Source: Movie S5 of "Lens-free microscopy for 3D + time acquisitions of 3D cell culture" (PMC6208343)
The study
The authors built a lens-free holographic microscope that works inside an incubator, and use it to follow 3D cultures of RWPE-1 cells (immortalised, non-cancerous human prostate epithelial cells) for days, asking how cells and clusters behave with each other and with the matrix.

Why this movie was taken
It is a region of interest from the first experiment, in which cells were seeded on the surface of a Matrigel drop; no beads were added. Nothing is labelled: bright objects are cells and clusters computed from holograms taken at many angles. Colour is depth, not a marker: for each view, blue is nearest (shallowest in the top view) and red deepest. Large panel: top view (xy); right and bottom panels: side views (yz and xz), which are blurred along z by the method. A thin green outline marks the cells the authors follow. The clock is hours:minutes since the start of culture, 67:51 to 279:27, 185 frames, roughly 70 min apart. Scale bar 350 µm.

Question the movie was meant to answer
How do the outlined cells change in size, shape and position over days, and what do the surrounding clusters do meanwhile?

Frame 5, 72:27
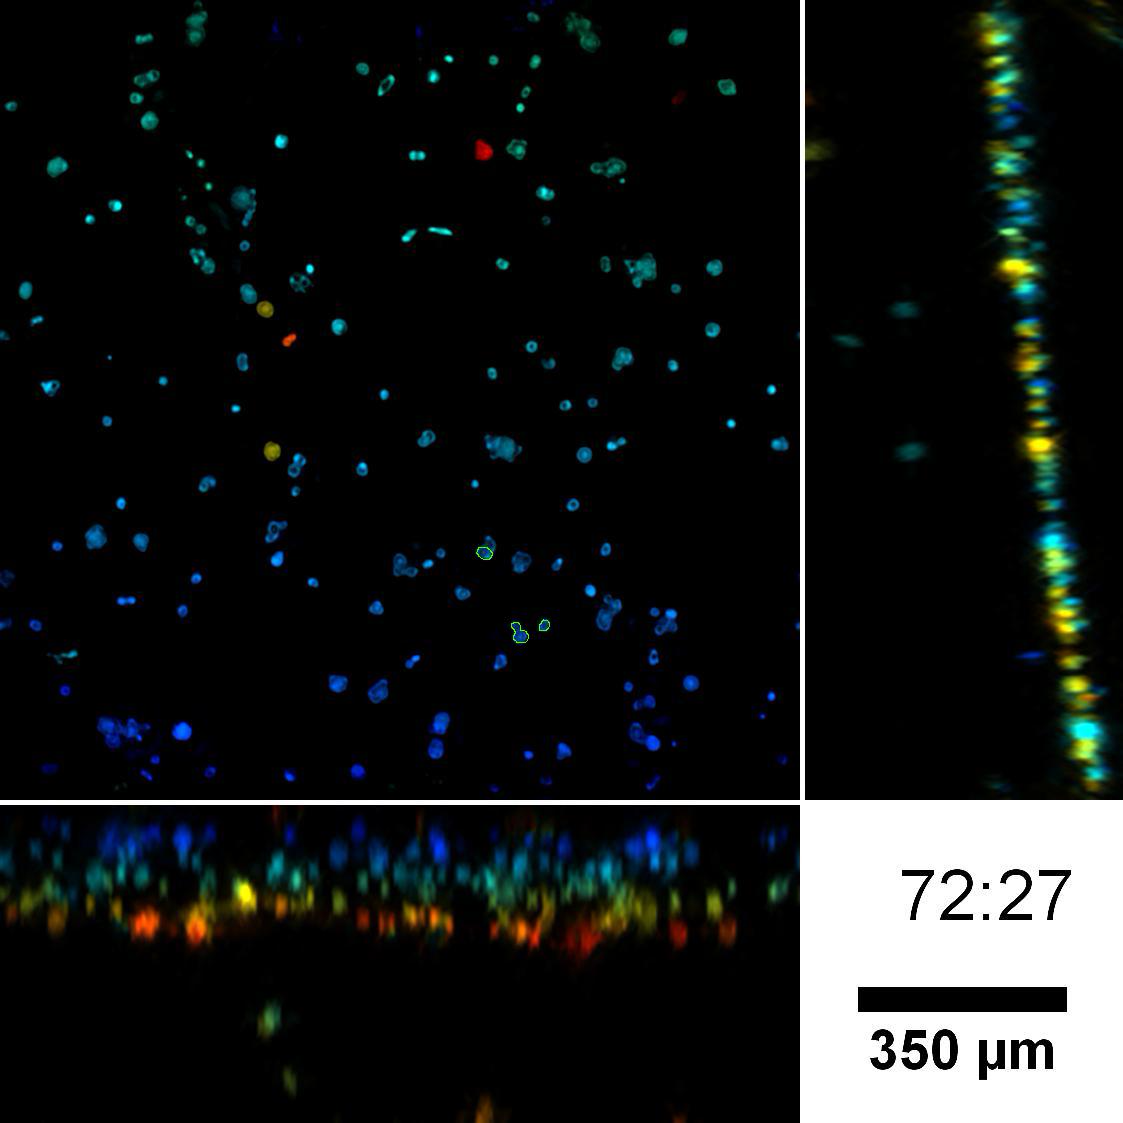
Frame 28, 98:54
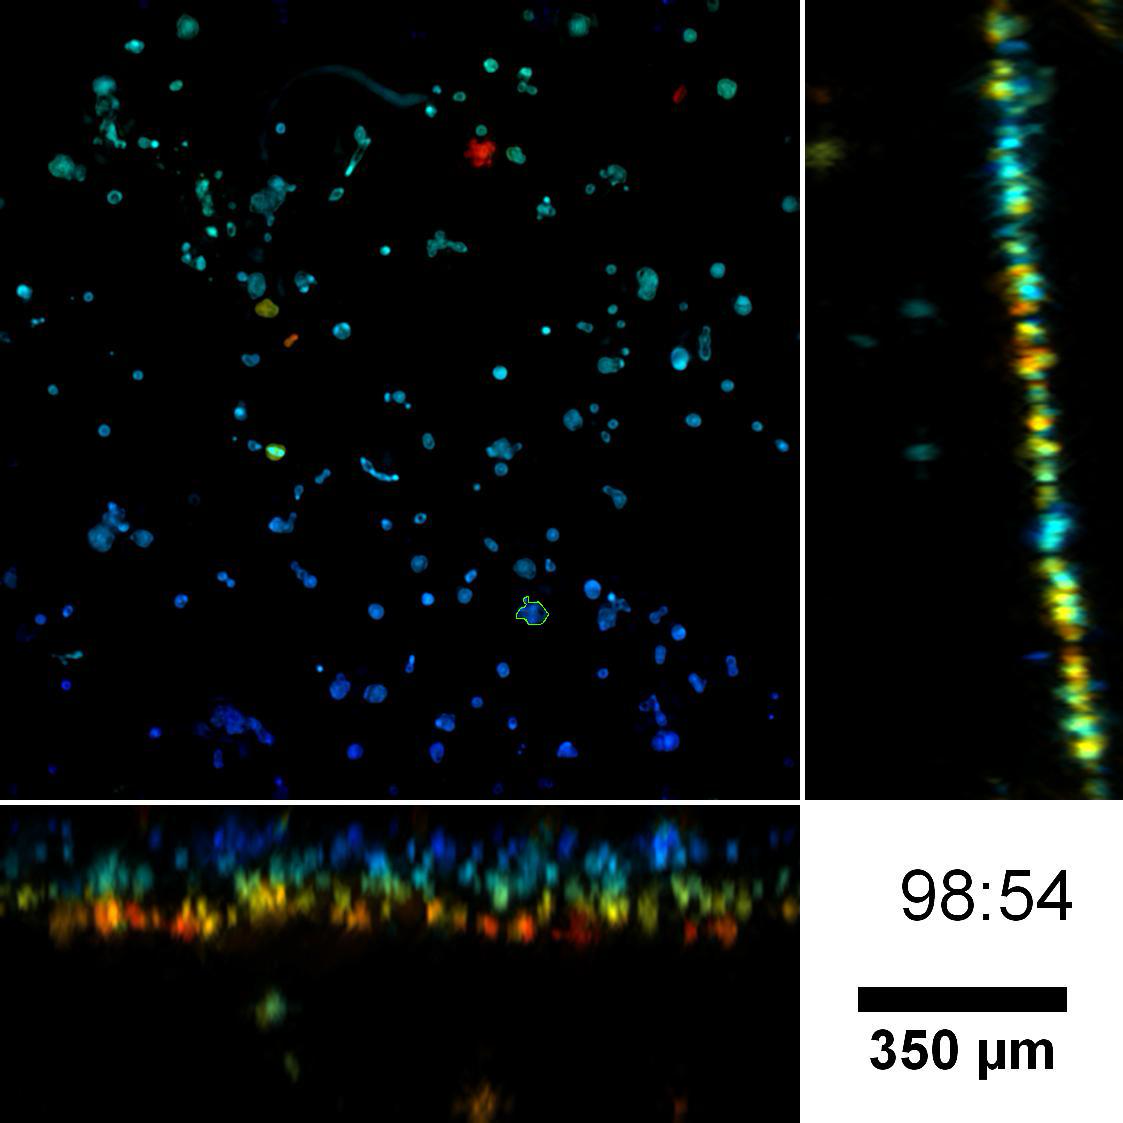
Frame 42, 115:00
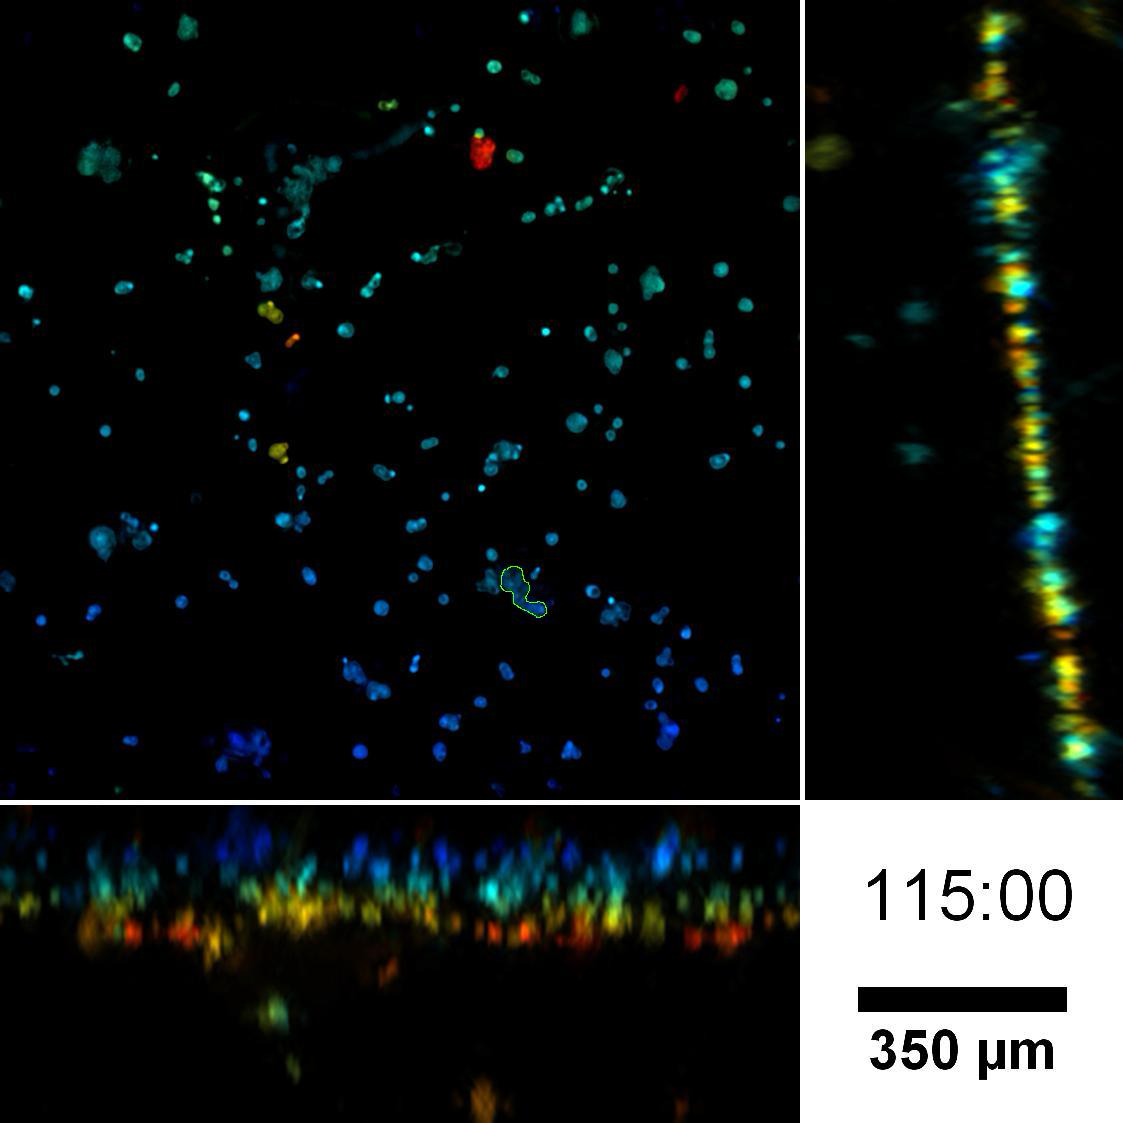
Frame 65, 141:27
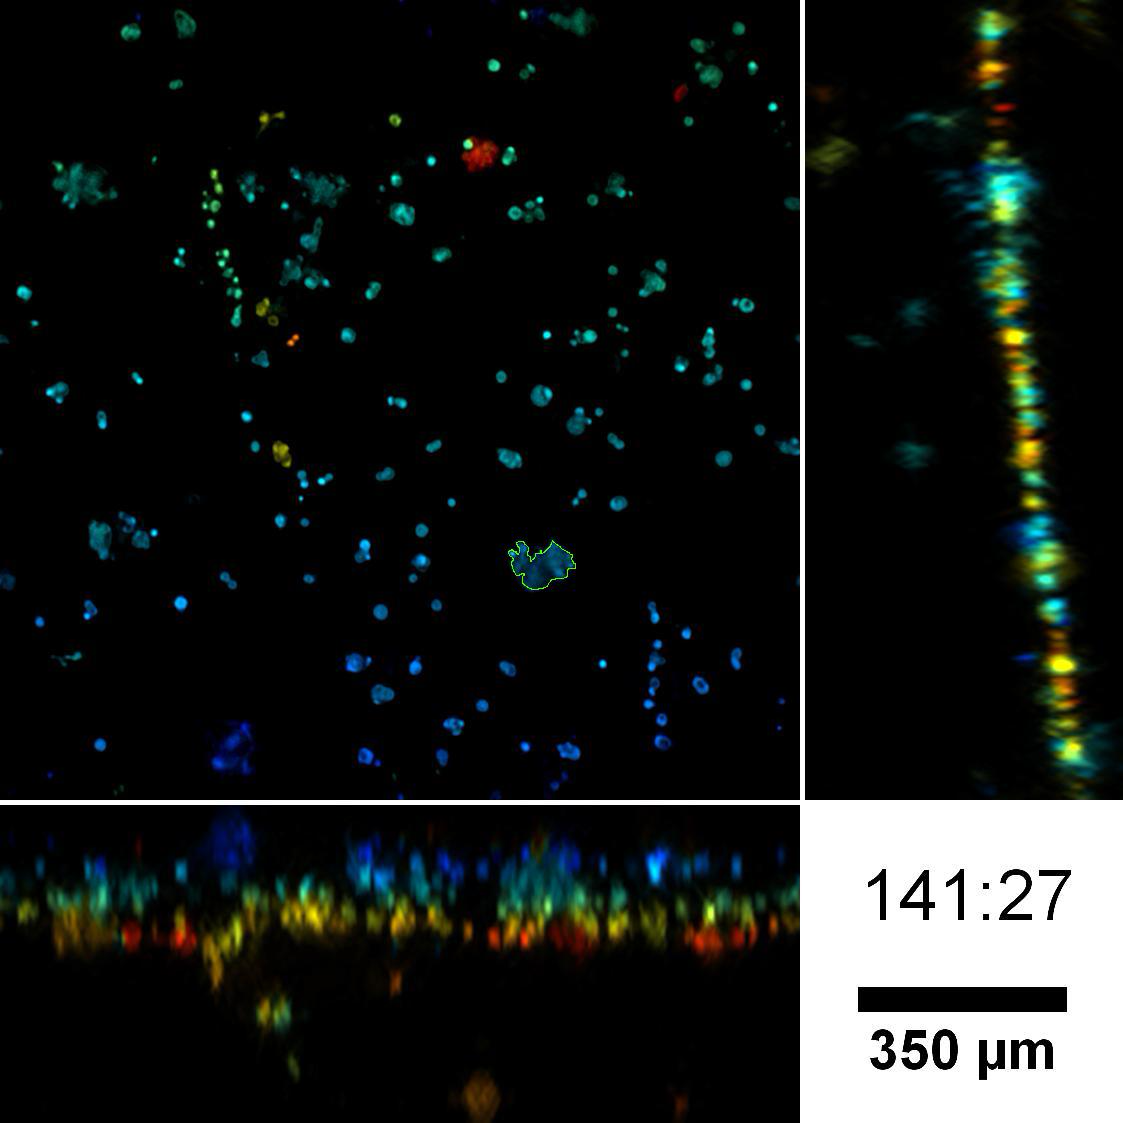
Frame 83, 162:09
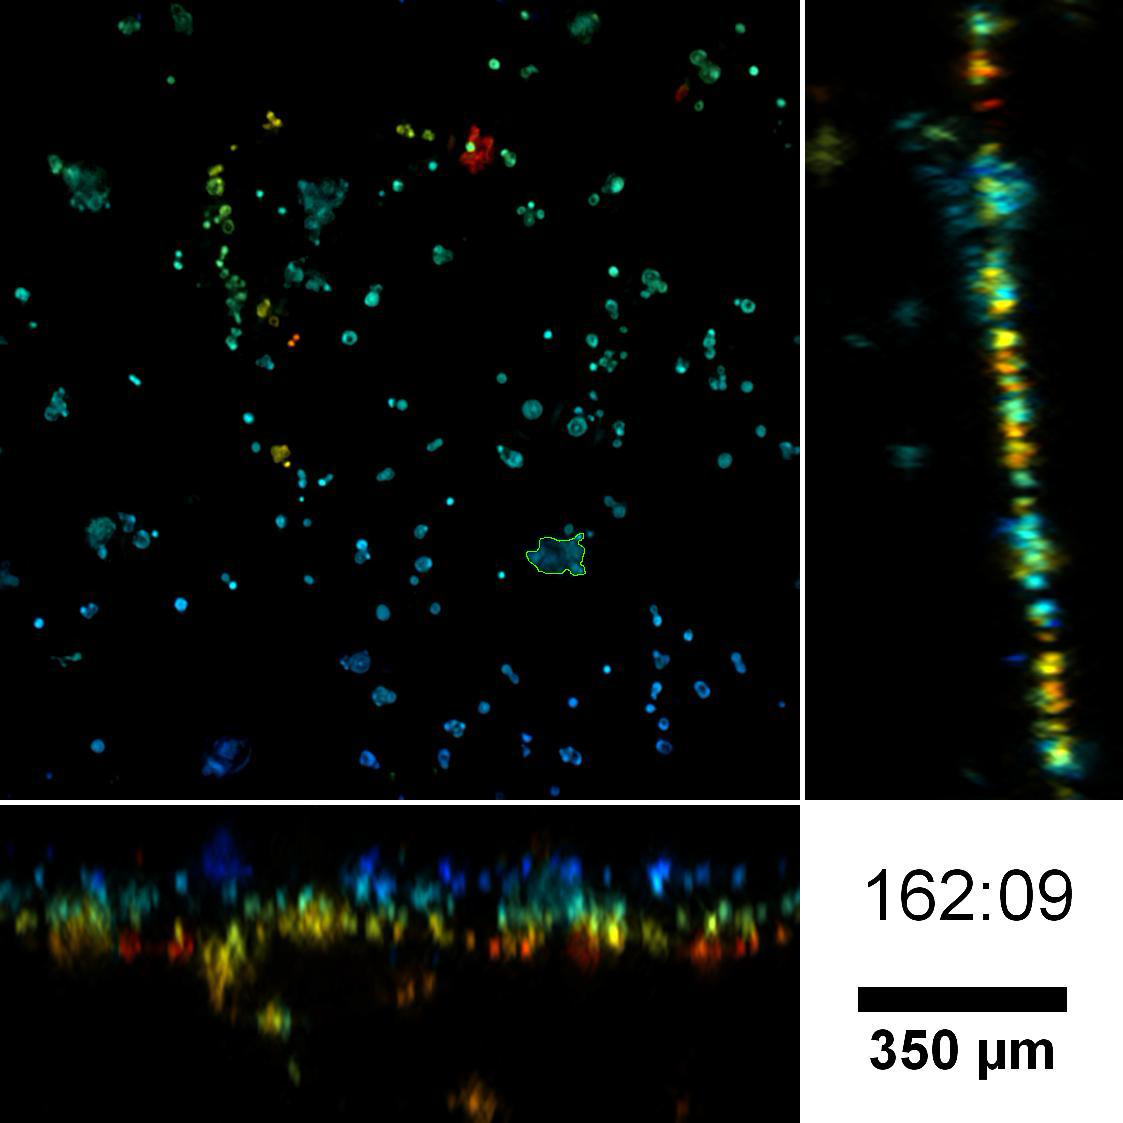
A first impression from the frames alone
The surface layer slowly approaches cells deep in the gel, so the late 'drift' is not uniform. Seen: after the early joint rise, the surface layer descends while the deepest cluster stays at almost the same depth and a mid-depth cell moves only slightly. By eye, the gap between the layer and the mid-depth cell falls by about a third (about 215 to 145 µm if z is scaled like xy), steadily through the sampled frames. Rigid drift would preserve this gap, so the earlier note that the field deepens together is incomplete. Inference: the gel may be thinning through softening, proteolysis or cell-driven compaction, or surface cells may be sinking into it. The graded shift (large at the surface, small at mid-depth, near zero at the bottom) fits compression of the whole gel.

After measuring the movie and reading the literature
Gel under the cells thins by a third
Over nine days the layer of prostate cells on one gel drop steadily came about a third closer to the few objects buried below it, while the whole field also drifted up and down; what causes the gel to thin is untested.

No cell-free gel, inhibitor test or raw volume is available, so the cause of what follows is untested.

Cells were seeded on a Matrigel drop, and a few objects lie buried hundreds of micrometres below. Is the late 'drift' rigid, or does the gel between surface and buried objects shorten?

It shortens. In S5, 4 of 4 surface-to-buried gaps fall: cell A from 224 to 147 µm (-34%, 0.37 µm/h, scatter about 1.5 µm), cell B -40%, a small deep object -34%, a shallow object -48%. Sudden steps of the field move surface and buried objects nearly together, so drift does not make the gap. The field rises and then falls, but the gap declines throughout. One correction: the deepest cluster is cut by the volume edge in S5. S1, where it wraps round, shows the deep object sinking 61 µm while the surface sinks 133 µm over the same frames: graded, but not zero.

Is it the gel, or cells sinking into it? Buried objects also approach one another: 2 of 2 pairs in S5 and 4 of 4 in S1, by 21-28%. These are the same few objects in one culture, and some are live clusters. Surface-to-A loss is larger (34-37%), so some sinking may add to it. A changing depth scale is unlikely, because surface tilt falls only 2-12%. The same near-constant tilt also speaks against simple uniform compression of a wedge, unless the dish is tilted.

A separate bead culture, S6, agrees in part. From 40 to 140 h, beads 180-280 µm deep come 68 µm closer to the layer's upper edge and beads 480-640 µm deep 104 µm closer. Against this, the shallowest beads (80-180 µm) hardly approach it (-6 µm by 100 h, interval -14 to 4), and strain in the deep gel depends on method and baseline: positive until 140 h in one analysis, zero to -22% in the other. So a zone of strongest loss directly under the cells is not established.

The paper says nothing of this for the first experiment (text, Figs 2 and 3). For the second, Fig. 6c plots bead heights that converge, and the text calls the late phase 'a slow drift'. The effect is thus partly in print, unnamed. Height loss on gel compaction is expected, and epithelial degradation of another gel is known.

Best reading: real thinning of the gel in this culture (about 75%). Proteolysis, contraction and passive settling or dissolution remain open. Bead-loaded drops with and without cells, plus inhibitors, would decide. In practice, depth tracks here need correction for thinning as well as drift.

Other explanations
Rigid or focus drift (below 3%): steps move surface and buried objects together while gaps fall smoothly.
Volume-edge truncation: true for the deepest objects in S5 only; A, B and the small deep object stay inside, and wrapped S1 agrees.
Time-varying z-scale error (about 10%): should shrink tilt as much as gaps. Tilt falls 2-12% while gaps fall 21-37%, and in S6 tilt rises from 38 to 46-52 px. A rigid rotation could mask part of a tilt change, so this is strong but not final. Constant axial blur (18-22 px) is weak evidence, because blur is set by angle. The 1.41 factor in the supplement concerns the air objective of the reference microscope and is constant.
Surface cells only sinking into an unchanged gel (about 15% as sole cause): explains part of the larger surface-to-A loss (34-37%) but not the 21-28% loss between buried objects.
Live clusters migrating in z: possible for A and B; the small deep object and S6 beads make it insufficient.
Sideways slumping: fitted xy expansion 0.2-1.2% with residuals of 3-6 px; loose bound for this field only.
Passive softening, dissolution, syneresis or osmotic loss without cells (about 40-50% given thinning): not excluded.

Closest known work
Nearest, opened: PMC6208343 (source). Fig. 6c plots depth-dependent bead descent in the second culture. Same effect; differs in calling it slow drift, giving no strain and not treating the first culture. What is left as new: the measured thinning in the first culture, its separation from rigid drift, and the shortening between buried objects.
PMC11014880 (passages opened): model of cell-induced gel contraction with gel height as a variable; height loss is expected but usually only diameter or area is measured. Differs: theory, free-floating gels containing cells.
PMC10762242 (passages opened): nasal organoids gradually degrade a collagen-based hybrid gel, slowed by an MMP inhibitor; it calls Matrigel degradation slow. Differs: other gel, no depth tracking.
PMC3275555 (abstract only): protease-dependent invasion into Matrigel; no thickness.
PMC3972096 (abstract opening only): breast cells and matrix in real time; no drop height.
No paper found tracking Matrigel drop height under surface-seeded RWPE-1 cells (8 searches, open subset only).

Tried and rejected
Xz tracking of A and the small deep object failed late, when a migrating multicellular train overlapped them; yz tracks used instead. Deep-object gaps at frame 185 in S5 are truncated and not used: to frame 144 the second deep object to the small deep object goes 60 to 51 µm, and the apparent 36 µm at frame 185 is partly edge. First S6 surface fit (peak of layer, 20 h) had bad windows (z = 0 and 80): dropped, though it too showed gaps shrinking. Replacement uses the upper edge of the layer for x > 300 only; a layer that thickens upward would hide loss of gel. First S6 bead run gave no output; rerun as a check, where bead-only strain is positive until 140 h. My earlier claim of strongest loss right under the cells is withdrawn: S6 shallow beads do not show it.

